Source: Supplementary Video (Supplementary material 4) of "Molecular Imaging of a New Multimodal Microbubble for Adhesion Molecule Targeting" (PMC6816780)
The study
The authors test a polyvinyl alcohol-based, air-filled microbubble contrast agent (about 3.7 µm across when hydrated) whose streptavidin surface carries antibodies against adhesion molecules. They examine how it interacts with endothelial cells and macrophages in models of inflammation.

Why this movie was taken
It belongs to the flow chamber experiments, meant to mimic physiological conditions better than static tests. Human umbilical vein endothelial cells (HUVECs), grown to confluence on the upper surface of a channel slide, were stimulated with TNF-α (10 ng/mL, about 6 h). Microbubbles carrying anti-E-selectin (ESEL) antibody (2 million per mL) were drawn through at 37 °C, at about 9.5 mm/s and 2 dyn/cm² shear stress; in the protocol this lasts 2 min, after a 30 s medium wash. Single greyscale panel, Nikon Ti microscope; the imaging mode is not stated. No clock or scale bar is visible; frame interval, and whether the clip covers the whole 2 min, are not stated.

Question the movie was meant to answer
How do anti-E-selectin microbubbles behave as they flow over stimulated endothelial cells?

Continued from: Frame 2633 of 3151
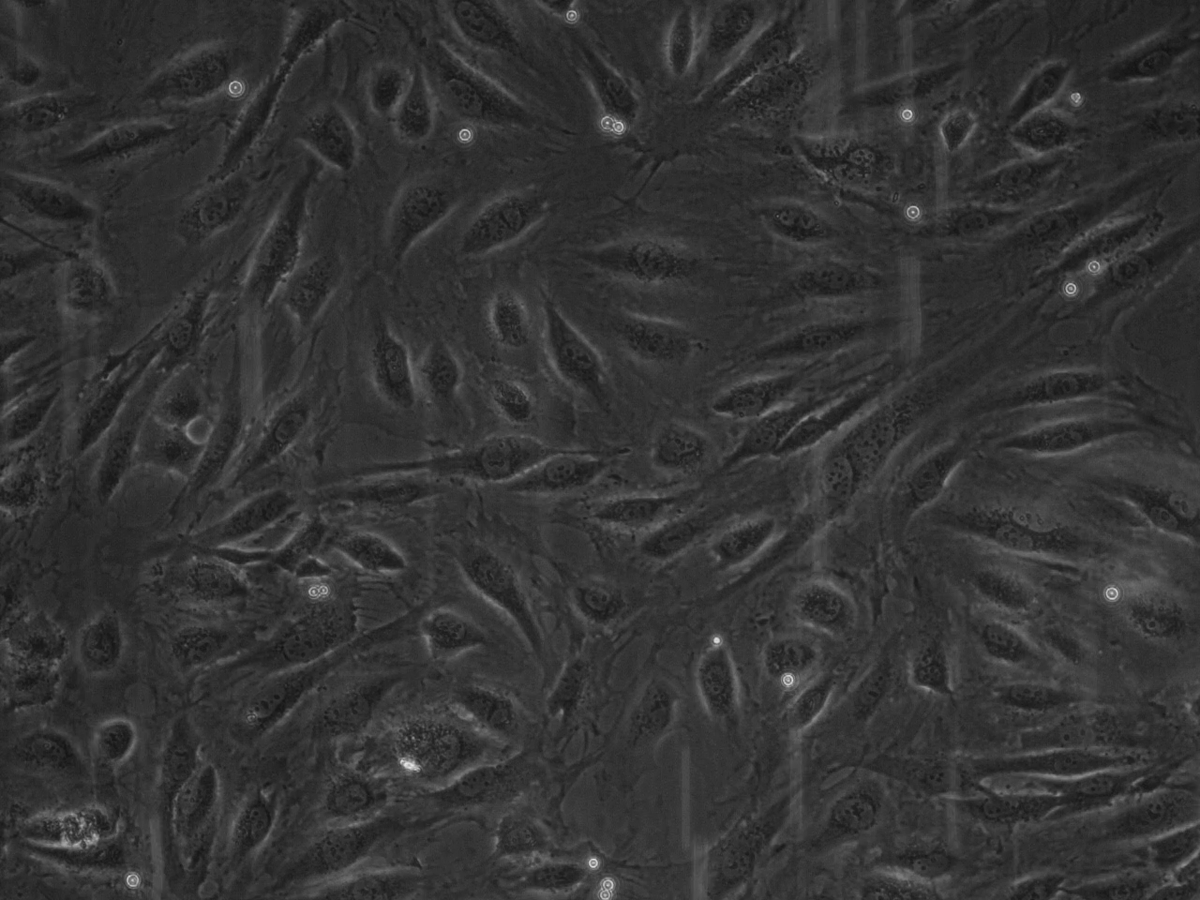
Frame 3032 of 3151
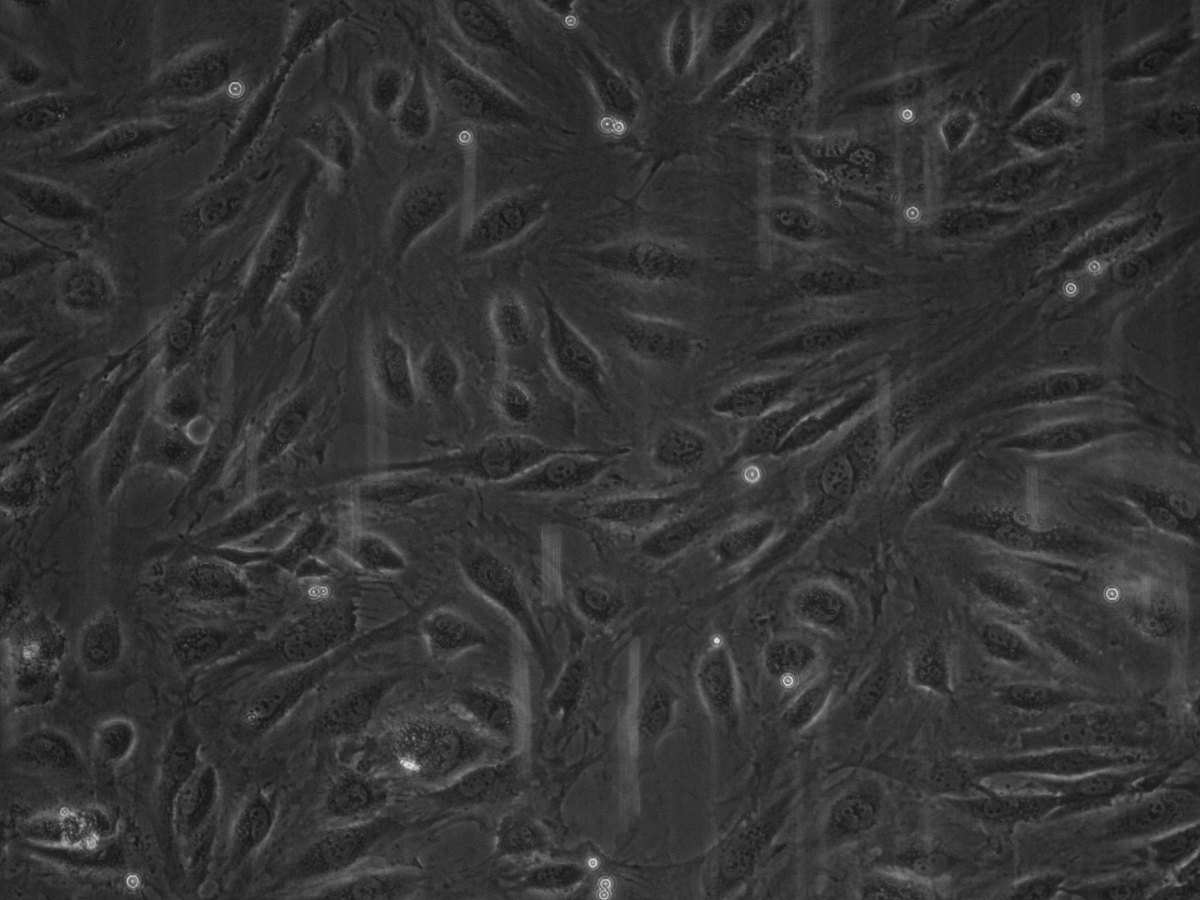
The endothelium makes three new lasting captures over this interval, within the range seen before, while two other bubbles are braked and then escape. All three lasting gains lie on two granular cells. One takes a small group of bubbles from mid-interval; the other, already full of bright granules, gains one bubble that slides more than a width before settling and later a second. These two cells are a small part of the sheet, so if they are stressed, altered membranes could be binding bubbles nonspecifically, although three sites could also fall there by chance.

The clearest escape is also the clearest stop-and-go motion. A bubble arrived as a streak, stopped sharply beside a spindle cell, slid about a width, held, then jumped more than two widths to a second stop. It soon gave way again, moved off as a short streak, then a longer one, and was gone. Such pauses and jumps fit a few antibody–E-selectin bonds holding until they fail together and then re-forming downstream. Another bubble, farther upstream, hopped about two widths and left within some 40 frames. A large bubble has just stopped slightly upstream of the first escape, its hold untested.

All established captures survive. One near the upstream edge crept about a third of its width, the others scarcely at all, which fits enough bonds sharing the drag. Most cells are still bare, so E-selectin saturation remains unlikely. The sheet stays intact.

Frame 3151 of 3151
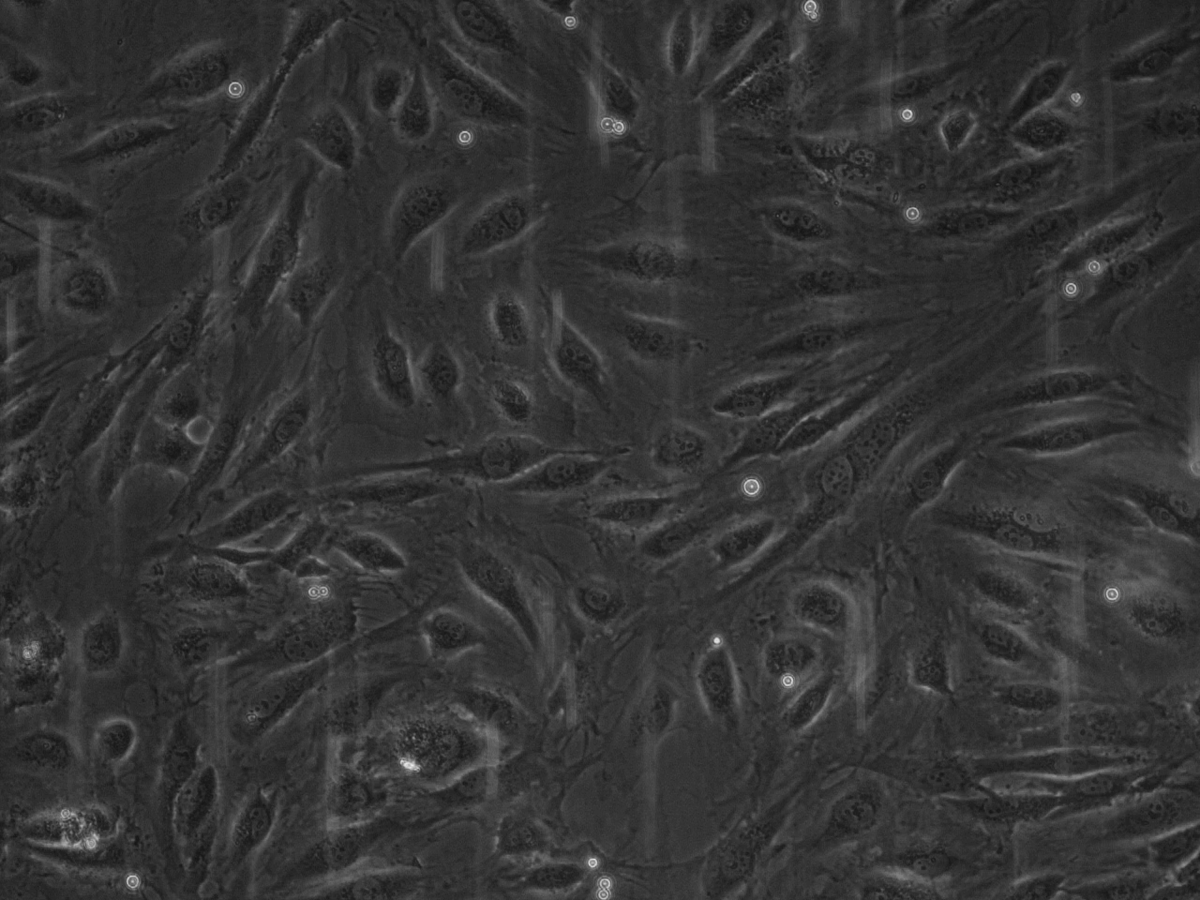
The endothelium ends the clip holding about twenty bubble sites, while one recent capture still creeps. The large bubble that was untested last time stayed bound but moved about two-thirds of its width downstream in small, fairly steady steps, slowing only over the last few pictures. Such slow travel suggests it is tethered, probably as antibody–E-selectin bonds break behind and form ahead. Its larger ring may mean a bigger bubble, which would feel more drag, or one sitting at a different height.

A small cluster appears at the upstream edge of the field midway and edges only slightly inward, so it too is held, though briefly tested. Capture is therefore still going on at the end, with no sign that the sheet has run out of binding sites.

Older captures barely move and none is lost, although streaks show flow continuing. Overall, most bubbles pass, a few are braked into lasting arrest, and some escape early. The sheet stays intact. Without a control, E-selectin specificity remains unproven here.

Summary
TNF-α makes endothelium display E-selectin, which normally slows passing leukocytes. Here antibody-coated bubbles take the leukocyte's place, so arrest depends on a bubble touching the sheet and forming enough antibody–E-selectin bonds before shear carries it past. The frame interval is unknown, so times are frame numbers.

Through frame 771 the endothelium was intact and captured nothing; the bright point at one spindle cell's tip was there from the start. Faint streaks show that a few bubbles were already passing from about frame 450, and their number rose several-fold by 1037. The first firm arrest came near 1273, and a pair followed by 1436. Five lasting sites were added by 1835, three by 2234, five by 2633, three by 3032 and two by 3151, many after a slide of one to two bubble widths. At least six recent captures were lost, two in each interval from 1835 to 3032, while every longer-held one survived. By 3151 about twenty sites held while streaks showed flow continuing, and the sheet had not visibly retracted or detached.

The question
The movie answers this partly. It shows clearly how the bubbles behave: most flow past, some touch down and move in short stop-and-go slides, and a minority arrest and stay. Compare the nearly empty sheet at frame 771 with 1835, 2633 and 3151, where the same bubbles stay bound; the losses show that early attachment is reversible. This fits a few bonds braking a bubble and more bonds holding it. In other work, bubbles carrying a natural selectin ligand mostly rolled slowly on platelets, and adding an antibody against an activated platelet receptor increased firm arrest (PMC5668440). The movie cannot show that E-selectin is responsible, because it includes no unstimulated cells, control-antibody bubbles or E-selectin label. Nor does it give binding efficiency, because passing bubbles cannot be counted reliably and the time scale is unknown.

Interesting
First, bubbles often pause and jump before stopping or escaping. One, between 2725 and 2851, stopped, slid, jumped more than two widths, stopped again and was swept off. Bonds may turn over at the contact, or membrane tethers may lengthen and break. The motion is clear but its cause is uncertain. Fast imaging at several shear stresses and antibody densities, with labelled membrane, could separate these.

Second, captures look uneven: at 3151 about ten of twenty sites lie in the upstream third and only three in the middle third, and all three lasting gains between 2633 and 3032 lie on two granular cells. Endothelial cells can differ in E-selectin, but bubble depletion, nonspecific binding to stressed cells, uneven delivery or chance could explain it. My confidence is low. Staining E-selectin and cell viability afterwards, mapping more fields and reversing flow would test it.

Third, several lasting sites hold pairs or small clusters, and one cluster turned broadside before holding. Two others broke away, so being a cluster does not guarantee arrest. Aggregates may gain more bonds than the added drag costs them, or simply be common in the suspension. The clusters are clear, but preferential capture is a guess. Comparing aggregate fractions in the inflow and on the cells, using matched control-antibody bubbles, would test it.

